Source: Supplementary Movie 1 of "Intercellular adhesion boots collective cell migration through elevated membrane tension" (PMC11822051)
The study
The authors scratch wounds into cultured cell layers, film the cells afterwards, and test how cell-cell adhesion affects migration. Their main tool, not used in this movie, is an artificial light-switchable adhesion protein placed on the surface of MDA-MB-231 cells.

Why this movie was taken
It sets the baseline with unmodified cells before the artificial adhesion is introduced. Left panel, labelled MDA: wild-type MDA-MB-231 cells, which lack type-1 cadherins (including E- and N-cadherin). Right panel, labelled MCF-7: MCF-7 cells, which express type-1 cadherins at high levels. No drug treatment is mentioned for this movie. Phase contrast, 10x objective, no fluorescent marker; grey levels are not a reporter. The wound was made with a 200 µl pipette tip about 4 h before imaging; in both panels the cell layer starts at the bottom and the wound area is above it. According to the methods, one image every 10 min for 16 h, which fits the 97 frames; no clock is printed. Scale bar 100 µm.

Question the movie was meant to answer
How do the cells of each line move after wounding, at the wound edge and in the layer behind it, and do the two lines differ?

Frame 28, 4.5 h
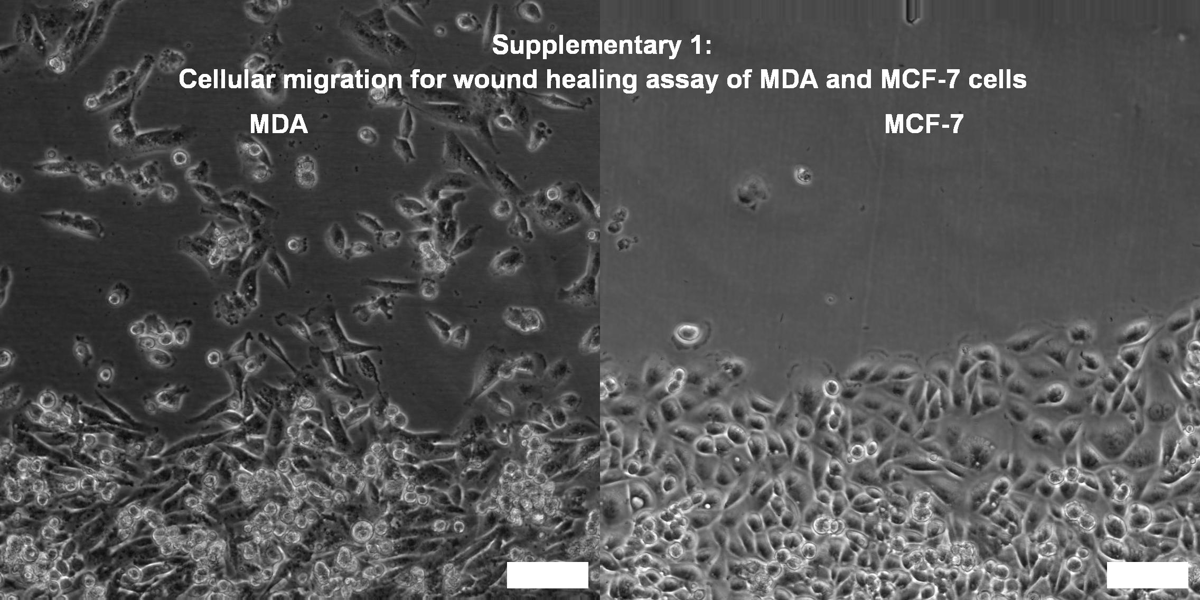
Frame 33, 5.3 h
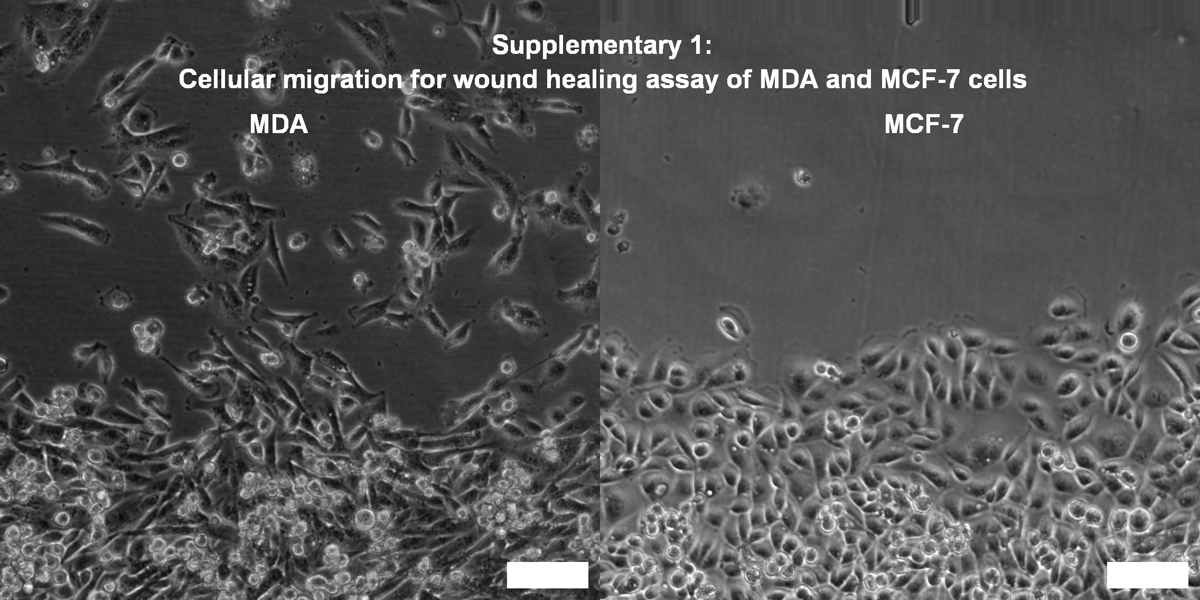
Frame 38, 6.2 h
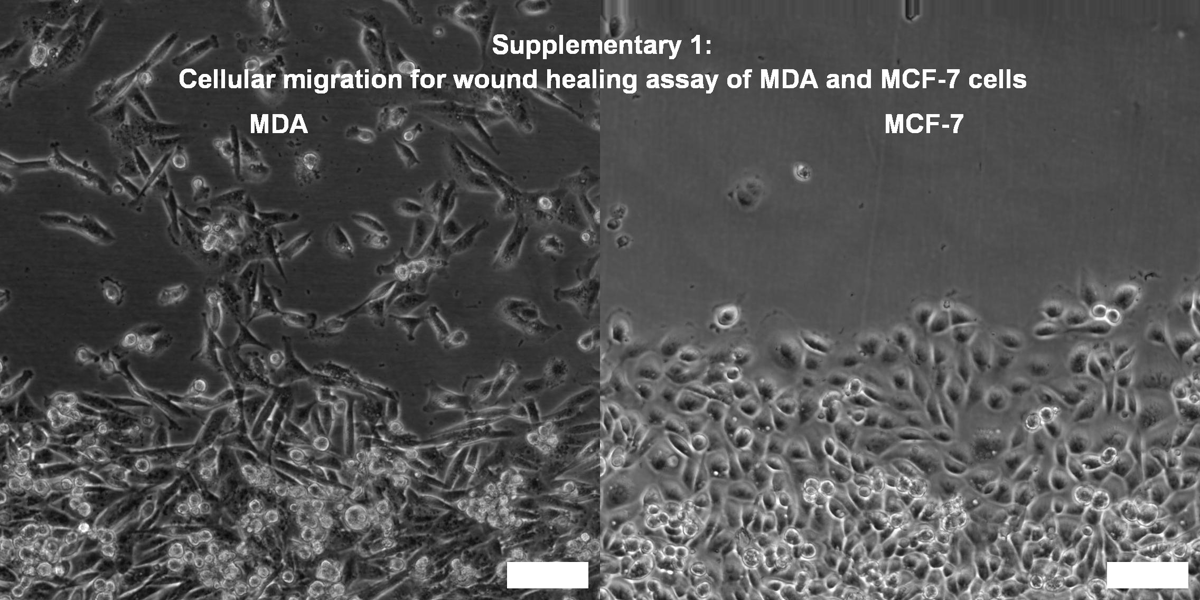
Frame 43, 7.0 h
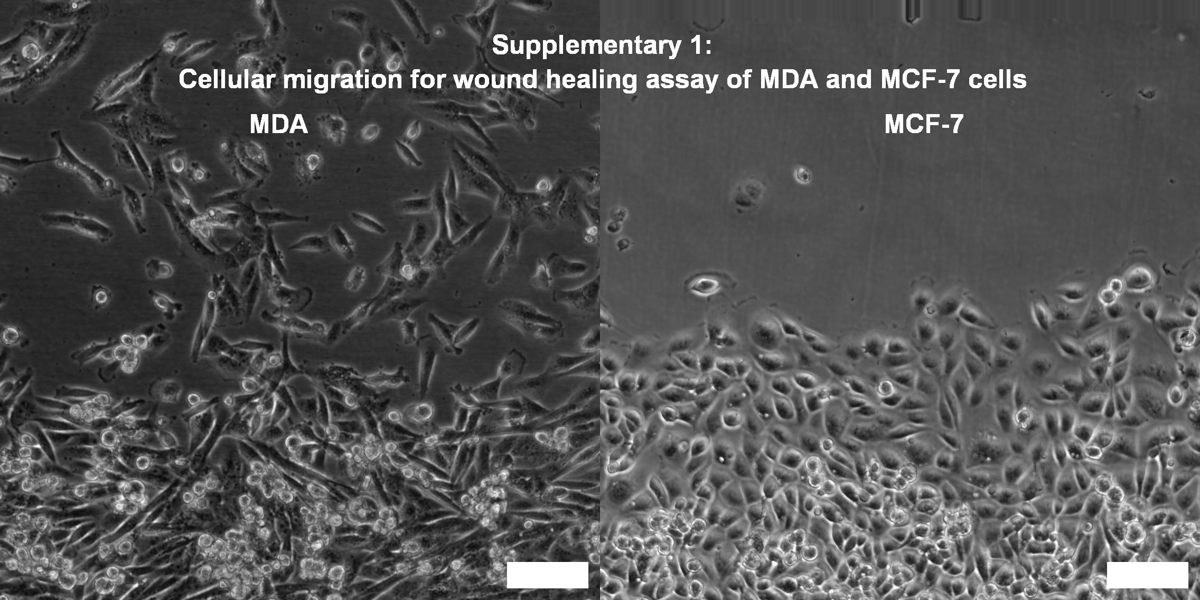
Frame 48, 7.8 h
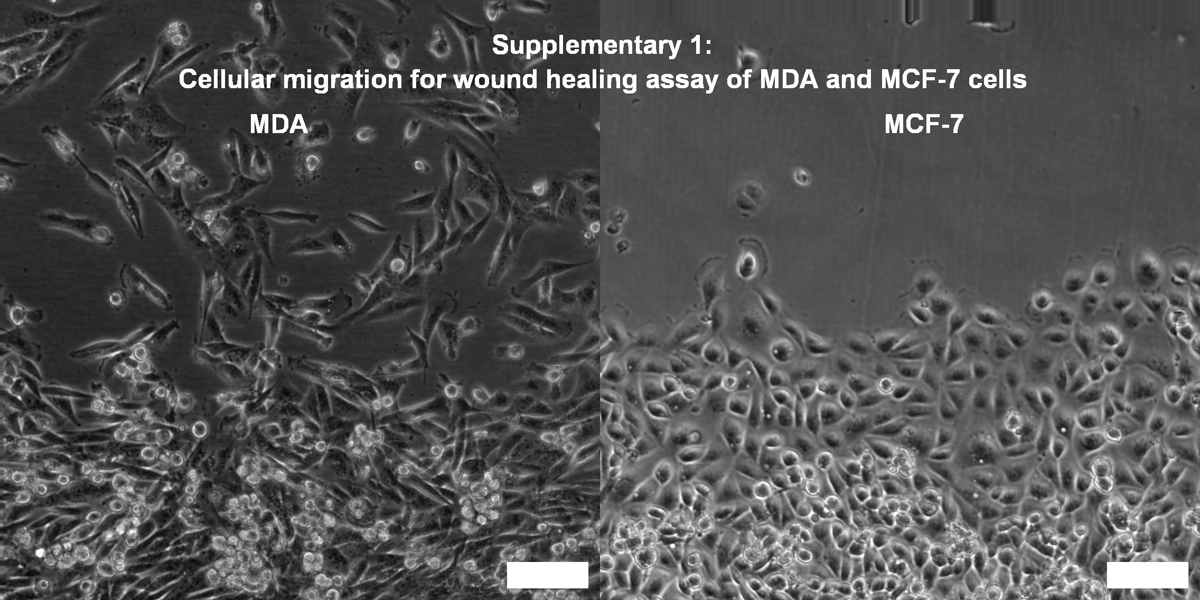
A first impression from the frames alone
Cadherin-rich MCF-7 front cells repeatedly leave the sheet, and some come back. Single cells leave the front from about 4.2, 9.7, 10.3 and 11.3 h. Several then crawl obliquely, along the edge or back toward the sheet, and around 13.0-13.3 h some gather with others into a compact group just ahead of the front. Each release happens at a narrow projection with few neighbours, while the rest of the front stays continuous. High cadherin would predict a front that sheds few cells. Inference: local traction may exceed the few junctions at a projection, or junctions may be weakened selectively (mitotic rounding, cadherin endocytosis, partial EMT at the edge). Outliers are often faster than the sheet but share no direction, so the junctions may supply direction more than speed.

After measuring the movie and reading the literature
Some MCF-7 cells leave an "intact" wound edge
In one control film of strongly adhesive MCF-7 cells, five cells pull free of the advancing wound edge after the first 4 h and four of the five later touch the sheet or one another again, although the paper describes this edge as staying intact.

What is missing comes first. There is one MCF-7 field and no marker for force or cadherin, so the cause of the events below is untested, and nothing here extends to MCF-7 wounds in general.

What is seen is clear. MCF-7 is the paper's cadherin-rich control. For the first 4 h its front advances without a release that I could find. Then five cells leave, at about 4.2, 9.7, 10.5, 11.3 and 14.0 h. Four of the five later touch the sheet or each other; the fifth was not seen to return. Stage jumps shift whole fields and cannot detach single cells.

Four of the five cells carry a broad lamella before leaving, and three trail a rear tether that thins and lets go. None divides at release. This favours a spread cell pulling off its last contacts over mitotic rounding, but local junction weakening remains possible.

The four tracked escapees moved at medians of 44-77 um/h against 21-24 um/h for front-row cells, and the three usable tracks were less straight, 0.24-0.40 against 0.86-0.90. The trackers were similar, not identical, and may exaggerate the gap. The idea that junctions supply direction also meets contrary evidence: a cell that enters from the top, equally without neighbours, runs straight (0.96) at 117 um/h, and escapee E moves only outward.

Returning is partly passive. A stays near the edge until the front surrounds it. C and E meet inside the gap, D joins, and by about 13.3 h the group is continuous with the front. Some loose cells are immigrants from the top, not escapees. The link to projections is weak: A's site was near average about two hours before release and stood out only as the cell itself advanced, and three releases were not measured. An opened MCF-7 study even reports slower migration at sharp convex boundaries.

No other movie shows MCF-7. The artificially adhesive front in Movie 2 shed no cell in sampled frames; Movies 4 and 7 show isolated cells of untraced origin.

The paper says the MCF-7 edge "remained intact", citing this movie and a panel that ends at 3 h, before the first release. The movie qualifies that sentence without removing the contrast with MDA cells. Single-cell rupture from adhesive groups is known, as is shedding when junctions are weakened. What is left is a small new case in an untreated MCF-7 wound, from a limited search of open papers.

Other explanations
1. Mitotic rounding triggers release, about 0.05. FOR: A is bright and rounded from frame 23; a neighbour in the regrouped cluster rounds at 82-85 and divides at 86-88. AGAINST: 0 of 5 escapees divide at release; C, D and F leave spread.
2. Local junction weakening (partial EMT, cadherin endocytosis, low-cadherin cells), about 0.3, alone or together with traction. FOR: few cells leave while neighbours stay. AGAINST: 4 of 5 re-contact, though contact in phase contrast does not prove new junctions. No marker, so it cannot be excluded.
3. Loose cells are immigrants or debris: false for the 5 counted, each followed out of the sheet; true for T1 and other top-entering cells.
4. Stage drift or stabilisation artefact, under 0.02: jumps are whole-field.
5. Rejoining is passive because the front (about 21-24 um/h) reaches the loose cells: likely for A and part of the group; C and E meet inside the gap.

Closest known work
Nearest opened: PMC12410839 (passages). Cancer cells dissociate from collectively invading strands, mostly singly; stronger adhesion lowers but does not abolish rupture. Same: single tip cells break from an adhesive group. Differs: microchannels; reattachment not considered. Left as new: only that release, and re-contact in 4 of 5, occurs in an untreated MCF-7 scratch wound.
PMC12884785 (passages): MCF10A wounds have a smooth edge; many front cells detach and migrate singly after EDTA, as in PKN2 knockout, with shorter correlation length. Differs: junctions deliberately weakened.
PMC4831833 (passages): MCF-7 sheets released from stencils; E-cadherin stained; no actomyosin ring, unlike MDCK. It reports SLOWER migration at sharp convex boundaries, which does not support convex tips as sites of extra force. No single-cell escape in the passages read.
PMC9604284 (passages): leader/follower mixtures with TGF on fibres; not the same event.
PMC6110746 (abstract only): followers mechanically select leaders.
PMC6176993 (abstract only): collective-to-single transition of breast cancer in vivo, including E-cadherin-expressing 4T1.

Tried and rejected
Static-body registration across the whole movie failed after about frame 57, so later jumps come from sheet shifts. The automatic front merges loose cells after about frame 50. Mitotic release: 0 of 5. "All outliers are immigrants": rejected for 5, true for T1. "Free cells lack direction" as a general rule: dropped, because T1 is straight (0.96) and E goes only outward. "Release happens at narrow projections" as a cause: not accepted; measured for 2 of 5, partly circular. Not done: projection versus straight-stretch test, tracking of F, full-frame escape counts in the Cph1 movies.

